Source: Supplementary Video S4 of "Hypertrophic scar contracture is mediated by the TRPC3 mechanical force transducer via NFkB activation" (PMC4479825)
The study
The authors grow fibroblasts on collagen-coated elastic silicon chambers, stretch them with a motorised cell stretcher, and test what the ion channel TRPC3 does in the response. The cells in the calcium experiments are mouse NIH3T3 fibroblasts carrying either a TRPC3-GFP retroviral vector (TRPC3 overexpressing) or the empty GFP vector (control).

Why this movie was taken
It is one of four calcium imaging movies. Cells were loaded with the calcium indicator Fluo4-AM (green, brighter when calcium rises) and viewed live by fluorescence microscopy on the stretcher; the sorted cells also carry GFP, which is green too. Stretch was 20%, either repeated at 20 cycles per min or applied once and held. The file has no descriptive caption, so which cells and which stretch regime it shows is unsure; by its place as the last of the four, it may be TRPC3 overexpressing cells under a held stretch. Single field, no labels or printed clock in the frames supplied; frame interval and scale not given. Recordings lasted several minutes.

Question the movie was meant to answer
Does green fluorescence in the fibroblasts change over the recording, and if so when and in which cells?

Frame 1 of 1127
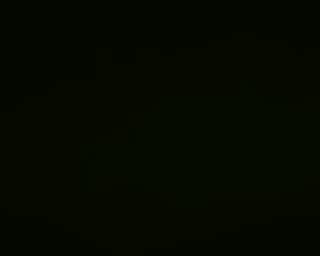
Fibroblasts sit anchored to the collagen-coated elastic chamber through integrin adhesions, so stretching the floor loads their membrane and actin cytoskeleton. In resting fibroblasts generally, pumps hold cytosolic calcium near 100 nM, roughly ten-thousandfold below the medium, so opening even a few channels can raise it quickly. TRPC3 is a calcium-permeable, non-selective cation channel, classically opened by diacylglycerol downstream of phospholipase C. Whether stretch gates it directly is less settled: TRPC3 with TRPC6 gave mechanically evoked currents in a sensory-neuron line but none in HEK293 or CHO cells (PMC3376737). Calcium entering this way can activate calmodulin-dependent enzymes, contraction and gene expression, which is why it matters for scarring. The experiment asks whether a 20% stretch raises Fluo4 fluorescence, and whether extra TRPC3 enlarges that rise; these are possibly TRPC3-overexpressing cells under a held stretch. GFP adds a steady signal, so only changes over time within a cell can report calcium.

The cells' state cannot be read yet, because the field holds only a broad, smooth glow with no cell outlines. The study's other three recordings start with sharp cells and then dissolve, over and over, into the same kind of glow, probably as the moving floor carries the layer out of focus. The fibroblasts here are therefore probably present but out of focus. Lost focus says nothing about their calcium, so a later frame with resolved cells must serve as baseline.

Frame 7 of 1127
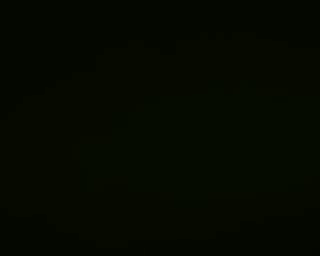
The fibroblasts show no readable calcium response over these six frames: no cell outline has emerged, and the faint central glow keeps the same level and general shape. Its edges shift only by about the smallest brightness step the file can hold, which is compression flicker and not Fluo4 brightening in any cell.

The steadiness of the glow argues against a fade-in over this stretch and fits a fluorescent layer that is still out of focus, its light spread evenly across the field. Channel-driven calcium entry would be expected to brighten individual cell bodies, each with its own timing, and nothing here has that form. Whether the cells are at rest or being stretched cannot be told, although a layer out of the focal plane is what a recent movement of the chamber could leave behind. This interval provides neither a calcium baseline nor evidence about TRPC3 activity.

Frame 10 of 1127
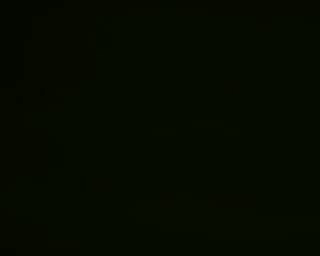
The fibroblasts still give no readable calcium signal: the faint haze has spread from the centre over most of the field and gained roughly a tenth in level, but no cell body or process has emerged within it. The gain comes abruptly just after frame 7 and then holds.

Calcium entry through TRPC3 or any other channel would brighten Fluo4 inside cell outlines, with differences between neighbours. A change that lifts even the field's edges at once more probably reflects the optics: in the study's other recordings the haze also shifts level while the layer is out of focus. A floor still moving through or toward the focal plane could do this here, as could a change of illumination or a re-encoded video frame.

Any later calcium rise should therefore be judged against nearby cell-free areas. Whether stretch has begun remains unknown.

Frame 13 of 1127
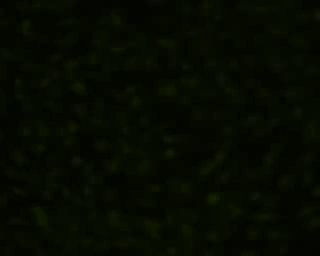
The fibroblasts come into view for the first time, as a dense population of faint, blurred bodies. Most are compact, and a few are elongated, as spread fibroblasts would be. They differ in brightness, probably through unequal GFP expression, dye loading or resting calcium, which one moment cannot separate.

Their appearance is not a sign of calcium entry. Cells across the whole field emerge together just after frame 10, while the total light from the field stays within about 1% of the haze at frame 9: cell bodies gain what the gaps lose. Stretch-opened channels could raise Fluo4 quickly in many cells, but that would add light and would not darken the gaps. The layer coming back toward focus explains both changes best, with video coding perhaps making it look more abrupt than it was.

The earlier haze was therefore probably this same cell layer out of focus. The cells are still soft, so they offer only a rough baseline. Focus lost and regained would fit a chamber that has just moved, but no movement has been seen, and TRPC3 activity cannot yet be inferred.

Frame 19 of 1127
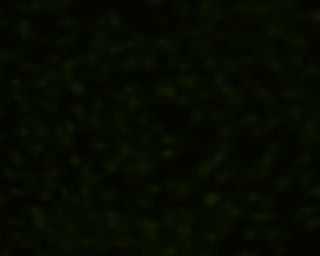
The fibroblasts show no convincing calcium rise: the same soft bodies brighten very little, and no cell or cluster pulls away from its neighbours. The compact cell near the middle of the layer and others that look slightly sharper change along with the whole field. Sustained TRPC3 entry should instead lift Fluo4 progressively within particular cells.

The layer drifts sideways as one sheet, fastest after frame 15 and slowing by frame 19, by less than a typical cell's width. Compact and elongated fibroblasts move the same way while keeping their shapes, so they are being carried by the chamber or stage rather than migrating. A 20% strain would spread cells apart along the stretch axis, but spacing across the field changes by no more than about 0.3%. A decelerating drift in a layer that is still slightly out of focus looks like mechanical settling, possibly after a movement of the stretcher that the recording did not catch, though slack being taken up is also possible. Calcium must now be followed in each cell as it moves.

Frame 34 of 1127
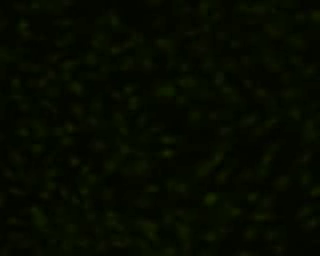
The fibroblasts still show no convincing calcium rise, but they come into clearer focus. From about frame 27 their bodies gain contrast frame after frame, across the whole layer at once, while the gaps between them darken and the total light stays the same. Fluo4 reporting calcium entry would add light inside cells without darkening the spaces around them, so regained focus explains the change better, with finer video detail perhaps adding to it. Compact cells in the lower part of the layer, including the brightest one and its dimmer neighbour, gain with the rest. A small calcium change hidden beneath this sharpening cannot be excluded.

The fibroblasts keep their spacing and shapes, and the shared drift has almost stopped, so no 20% stretch is applied within this interval. Drift dying away while focus improves fits a chamber settling after it was moved, or an operator refocusing. Contrast is still climbing at frame 34, so it is not yet a sound baseline, and a stretch already held before recording remains possible.

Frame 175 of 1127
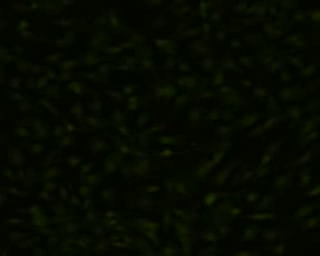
The fibroblasts appear to settle at a quiet calcium level, with no cell or cluster showing a convincing, sustained rise once they are sharp. Bodies across the layer keep gaining contrast until about frames 45–57 while the gaps darken, and the total light does not increase, so this is the end of the return to focus rather than calcium entry. From then the layer as a whole holds nearly steady to frame 175, and the brightest compact cell and its smaller neighbours fade slightly. The fade could include mild photobleaching of GFP or Fluo4, or dye leaking out.

Clearer outlines now reveal spindle-shaped fibroblasts lying roughly parallel to one another beside the brightest cell, while other regions point differently. Such local order probably comes from cell-to-cell crowding and contact guidance, so it does not reveal a stretch axis.

The cells keep their positions, shapes and spacing, so I see no 20% stretch being applied. Nor does focus come and go, as it does rhythmically in the study's other three recordings, so these cells are not being cycled. They could be unstretched or already held under strain. Frames 57–175 become the working baseline, and TRPC3 activity remains unread.

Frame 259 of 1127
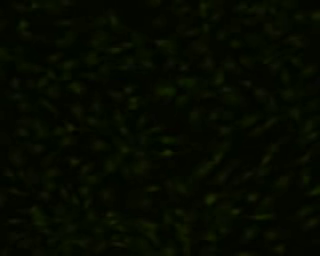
The fibroblasts still appear to be at a quiet calcium level, with no wave, shared rise or sustained climb through frame 259. Two neighbouring cells just above the middle of the layer look brighter late in the interval, one by little and the other by about a fifth above the gaps. The larger gain arrives in a single step near frame 235 and then stays flat. A small Fluo4 rise is possible, but calcium entry and clearance would usually give a changing slope, so a re-encoded patch of video is more likely. Elsewhere the balance leans down: more cells dim than brighten, including the brightest compact cell, which gives no support for calcium entry and could be mild bleaching.

The cells keep their positions, spacing and spindle shapes, so no new 20% stretch or cycling is visible. If a stretch is already being held, any early calcium transient may have passed before the recording began; if not, this is simply rest. The two neighbours are worth following to see whether their brightening persists.

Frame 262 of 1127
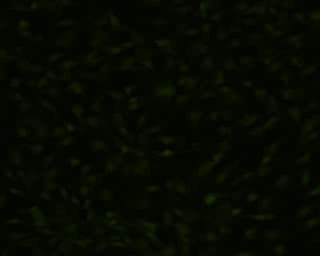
The fibroblasts still appear to be at a quiet calcium level, and the possible Fluo4 rise in the two neighbouring cells above the middle of the layer has not persisted. Both lose most of their extra brightness in the single step from frame 259 to 260, as faint bodies across the whole layer are redrawn, some dimmer and some clearer. SERCA and plasma-membrane pumps could clear a real calcium rise, but they would not alter unrelated cells and the gaps between them in the same frame. A refresh of the compressed video explains this better, so the small rise suggested at frame 259 was probably drift in the encoding, although a weak transient cannot be ruled out with the frame interval unknown.

The fibroblasts keep their positions, spacing and spindle shapes, so no new 20% stretch is visible. Later brightness should be compared with the refreshed frames 260–262, and TRPC3 activity remains unread.

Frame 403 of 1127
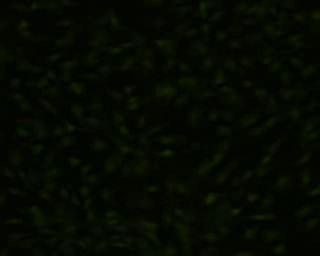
The fibroblasts as a population stay at a steady calcium level through frame 403: their average brightness hardly changes, and no wave or shared rise appears. Of the two neighbours above the middle of the layer, one looks a little clearer again, but by no more than a few per cent, so it does not revive the suspected Fluo4 rise. In the lower left of the layer some faint bodies fade while others gain, with no consistent direction or spread from cell to cell.

A few dim cells in the upper right of the layer do gain slightly on their baseline and keep the gain. Part of it arrives in small steps with the video refresh, so it may be coding or a local change of focus, but a modest calcium rise in these cells cannot be excluded.

The cells also keep their positions, spacing and shapes, so no new 20% stretch or cycling is seen. This steadiness gives no sign of a large, lasting calcium load across the layer, probably because any leak is balanced by the pumps. Steady GFP could mask a small change, and brief single-cell spikes could have been missed. Rest and an already held stretch remain indistinguishable, so TRPC3 activity is still unread.

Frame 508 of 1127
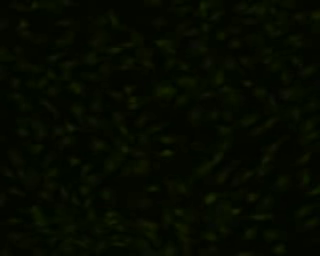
The fibroblasts remain without a wave or shared rise through frame 508, and the layer begins to lean downward. Roughly three cells dim for each one that brightens, and the average signal falls by about 3%: the brightest compact cell, a compact cell lower in the layer and the long spindle-shaped cells beside them look a little dimmer. The crowded cells to the left waver both ways. Mild bleaching of GFP or Fluo4, or dye leaking out, could explain the dimming. A slow recovery from an earlier calcium rise is also possible, but no such rise has been seen. Against this trend, a dim cell in the upper right of the layer climbs a little further, in small steps, which leaves a weak local calcium rise or better local focus as open possibilities.

The cells keep their positions, spacing and shapes, so no new 20% stretch or cycling is visible. If a stretch is already being held, it is producing no detectable further rise in the layer as a whole. TRPC3 activity therefore remains unread, because channels could be closed or their entry matched by calcium pumps.

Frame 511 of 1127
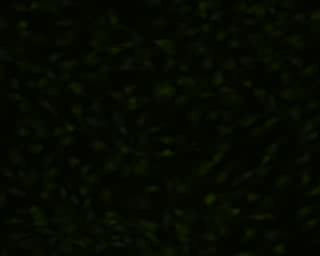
The fibroblasts show no convincing calcium change between frames 508 and 511. In the crowded left part of the layer, some bodies become slightly clearer while close neighbours dim or lose their edges, and similar mixed changes occur elsewhere, leaving the average cell where it was. Fluo4 can differ from cell to cell, but calcium entry would not redraw cell bodies and the gaps between them together in coarse patches. A refresh of the compressed video explains this better, especially as it comes about 250 frames after the similar one near frame 260.

The compact cell lower in the layer recovers a trace of brightness, while the brightest compact cell stays dim. The slight dimming seen by frame 508 is not undone by the freshly coded picture, so it is probably a real loss of fluorescence, by bleaching, dye loss or falling calcium, and not a fault that built up in the video.

The cells keep their positions and spacing, so no new 20% stretch is visible. Later changes are best compared with frame 511, and TRPC3 activity remains unread.

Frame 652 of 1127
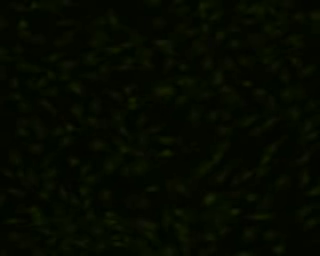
The fibroblasts now dim together. By frame 652 more than half of them have lost brightness and only about one in ten has gained, and the average signal above the gaps is down by about 8%. The brightest compact cell, both cells of the central pair and many faint bodies on the left take part, and the fall is gradual rather than tied to a video refresh. Nothing passes from cell to cell. Gradual, shared loss fits bleaching of GFP or Fluo4, dye leaking out or a slow fall in illumination; pumps slowly clearing calcium after an unseen response would look the same. Cells in the upper right of the layer largely resist the trend, perhaps because focus or dye loading differs there, or because their calcium is a little higher.

Fibroblasts in dense layers are often coupled by gap junctions, which can spread calcium signals, yet no such wave appears here. The cells keep their positions, spacing and shapes, so no new stretch is visible. Weak or brief calcium signals could be lost in this dim recording, and TRPC3 activity remains unread.

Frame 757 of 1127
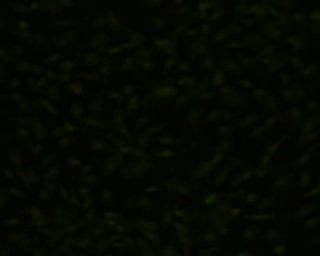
The fibroblasts keep dimming as a population through frame 757, with no cell brightening strongly and no wave crossing the layer. The average signal above the gaps falls by about another 8%, and cells that dim far outnumber cells that gain. A small compact cell in the upper right and the brightest compact cell fade, and both cells of the central pair slip a little. The loss is smooth and spread over the layer, so it is better explained by bleaching, dye loss or weakening illumination than by video coding; a slow decline in calcium remains possible.

Cell shape offers a second, weaker clue. In fibroblasts generally, a large calcium rise can activate myosin through calmodulin and myosin light-chain kinase, adding to Rho-driven tension. Here the spindle-shaped cells keep their length and spacing and no gaps open between them, so neither strong contraction nor a new stretch is visible, although firmly anchored cells can build tension without shortening. TRPC3 activity remains unread, and a held stretch begun before recording is still possible.

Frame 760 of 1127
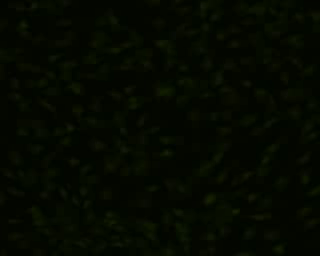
The fibroblasts show no believable calcium change between frames 757 and 760. They hold steady to frame 759, then in one step many bodies across the layer soften or sharpen together with the gaps between them. The long spindle-shaped cells look patchier and both cells of the central pair are redrawn, while some faint bodies in the crowded lower left become clearer. Pumps clearing calcium, or channels admitting it, would act inside individual cells and not redraw coarse blocks of cells and gaps alike. The step also comes about 250 frames after the one near frame 511, itself about 250 after that near 260, so a regular video refresh is the firm explanation.

The average cell brightness barely changes across this refresh, and the dimming of the previous 250 frames is not restored, which supports a real loss of fluorescence. The cells keep their positions and spacing, so no new stretch is visible. Frame 760 becomes the reference, and TRPC3 activity remains unread.

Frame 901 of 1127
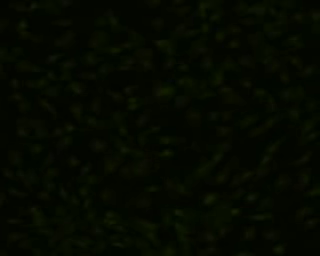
The fibroblasts hold almost level from frame 760 to 901, with no lasting rise across the layer and no wave between neighbours. The long spindle-shaped cells regain smoother outlines and the central pair stays visible, so their patchiness at frame 760 was a video refresh and not a calcium change. The brightest compact cell ends slightly dimmer, while neighbouring bodies waver both ways, and the average signal falls by only about 2%. The shared dimming of frames 511–757 has therefore nearly paused. Bleaching under constant light would usually slow smoothly, so illumination or focus may also have drifted, though the uneven pace does not identify a cause.

The cells also keep their positions, shapes and spacing, so no new stretch is visible. Had a held stretch caused a large calcium rise just before recording, pumps would probably have produced a shared decline in Fluo4 as they cleared it. A shared decline has occurred, but it came late, after a long steady start, which fits prompt recovery poorly and does not exclude slow recovery. TRPC3 activity remains unread.

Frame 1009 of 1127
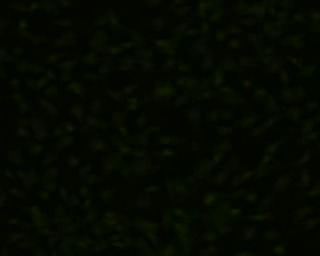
The fibroblasts dim again through frame 1009, with no wave between neighbours and no lasting rise in the layer. More than half lose brightness and about one in eight gains, for an average fall of about 6%. The lower cell of the central pair and the long spindle-shaped cells fade most plainly, while the brightest compact cell slips only slightly. Pumps clearing calcium after an earlier response could lower Fluo4, but a decline that starts and pauses without any preceding rise fits bleaching, dye loss or weakening illumination at least as well. The next video refresh is due about now; earlier refreshes did not bring lost brightness back, and another such result would strengthen the case for real loss of signal.

The cells keep their positions, shapes and spacing, so no new stretch or visible contraction occurs. Weak entry balanced by pumps would look the same as closed channels, so TRPC3 activity remains unread.

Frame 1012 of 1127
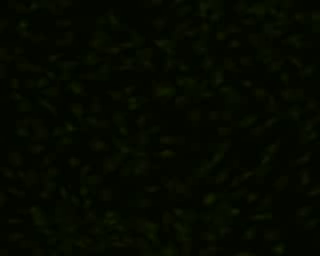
The fibroblasts show no believable calcium change between frames 1009 and 1012. By frame 1011 many bodies across the layer have turned blockier, and the gaps between them are redrawn too; frame 1012 then keeps nearly the same pattern. Calcium pumps could lower Fluo4 in many cells, but they would not reshape cells and gaps together, and this is the refresh expected about 250 frames after frame 760.

The upper cell of the central pair dims and the long spindle-shaped cells become patchier, while the lower cell of the pair and the brightest compact cell remain visible and gain nothing clear. On average cells end a little dimmer, a small step that probably belongs to the refresh. The test proposed at frame 1009 therefore leans toward real loss of fluorescence, since a freshly coded picture again fails to bring the lost brightness back; it cannot say whether bleaching, dye loss, illumination or calcium is responsible.

The cells keep their positions and spacing, so no new stretch is visible, and TRPC3 activity remains unread.

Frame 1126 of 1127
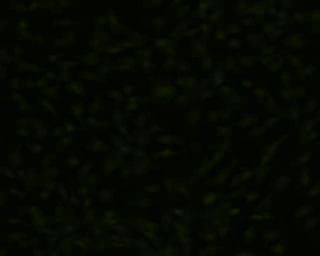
The fibroblasts end the recording dimmer than they began, with no wave and no shared calcium rise through frame 1126. As detail returns after the refresh, the long spindle-shaped cells regain smoother outlines, while the central pair and the brightest compact cell stay slightly dimmer or softer. None of them rebounds. Against frame 175 the average signal above the gaps is down by about a third, and nearly every cell is dimmer than at frame 403, so the loss is real and shared. It is smallest in the upper right of the layer, where a few dim cells even end slightly above their baseline.

Over the whole movie, then, the clear change is a slow fall, probably bleaching of GFP or Fluo4, dye loss or weakening light, with slow calcium recovery a less supported alternative. The cells keep their spacing and shapes, which argues against repeated stretching during imaging but fits either rest or a stretch held from the start. In the held case, channels may have admitted little calcium, or adapted while pumps restored the resting level before recording began. Steady GFP and the dim, compressed video could also hide a modest rise, so this is not evidence that TRPC3 is inactive.

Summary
Fibroblasts anchored to an elastic floor can convert membrane and cytoskeletal load into calcium signals. Channels such as TRPC3 can admit calcium, Fluo4 brightens as it binds it, and pumps including SERCA restore the resting level. In this movie the cells were hidden in a smooth glow through frame 10, probably because the layer was out of focus, as happens rhythmically in the study's other three recordings. They emerged just after frame 10, drifted sideways as one sheet with the movement dying away by about frame 25, and sharpened from about frame 27 to 57. Total light stayed constant meanwhile, so this was focus and not calcium, although the first emergence also falls on the regular video refresh. From then to frame 1126 they kept their positions, spacing and spindle shapes, so no new stretch or cycling was seen. The main change was a slow, shared dimming: about a third of the average signal above the gaps was lost between frames 175 and 1126, most steeply from 511 to 757 and with near-pauses at 260–403 and 760–901. Refreshes near frames 260, 511, 760 and 1012 redrew cells and gaps but did not restore the lost light.

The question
Yes, fluorescence changes, but mainly downward. More than nine in ten fibroblasts are dimmer at frame 1126 than at 403. No wave and no shared rise occurs once the cells are sharp. The brightening of two neighbours at frames 235–259 appeared in a step and vanished at the frame 260 refresh. A few dim cells in the upper right of the layer gained slightly and kept it, and cells there dimmed less than elsewhere, which could be local focus, coding or a weak calcium rise. Followed the same way, two of the study's other recordings show clear shared gains in cell brightness, one of about a third and one of about twofold, before declining, while the remaining one shows no shared rise and loses about a third. A large shared rise would thus have been visible here, and the dimming is comparable to a movie without a rise. Bleaching, dye loss or weakening light are the likelier causes; calcium recovery after an unseen response is possible. Without a visible stretch or known cell type, the movie says nothing firm about TRPC3.

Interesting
First, lost focus, regained focus and a dying sideways drift at the start suggest that the chamber had just moved, perhaps as a held stretch was applied, so an early calcium response may lie just before or within the unreadable frames. I have low to moderate confidence in this. A recording that starts before stretch, with focus tracking and fixed marks on the floor, would test it.

Second, the late dimming could hide calcium: fluorescence held up better in one region and fell unevenly in time. That the loss is real is fairly certain; its cause is not. An unstretched control under the same light, and a ratiometric or red indicator distinct from GFP, would separate bleaching from calcium. Imaging GFP before dye loading would show whether cells with more TRPC3-GFP rest at higher calcium.

Third, spindle-shaped fibroblasts form locally parallel groups with different orientations. The alignment is moderately certain; that it would make neighbours feel different strain along their length is a guess. Staining actin and adhesions, then relating each cell's angle to the known stretch axis and its calcium response, would test it.

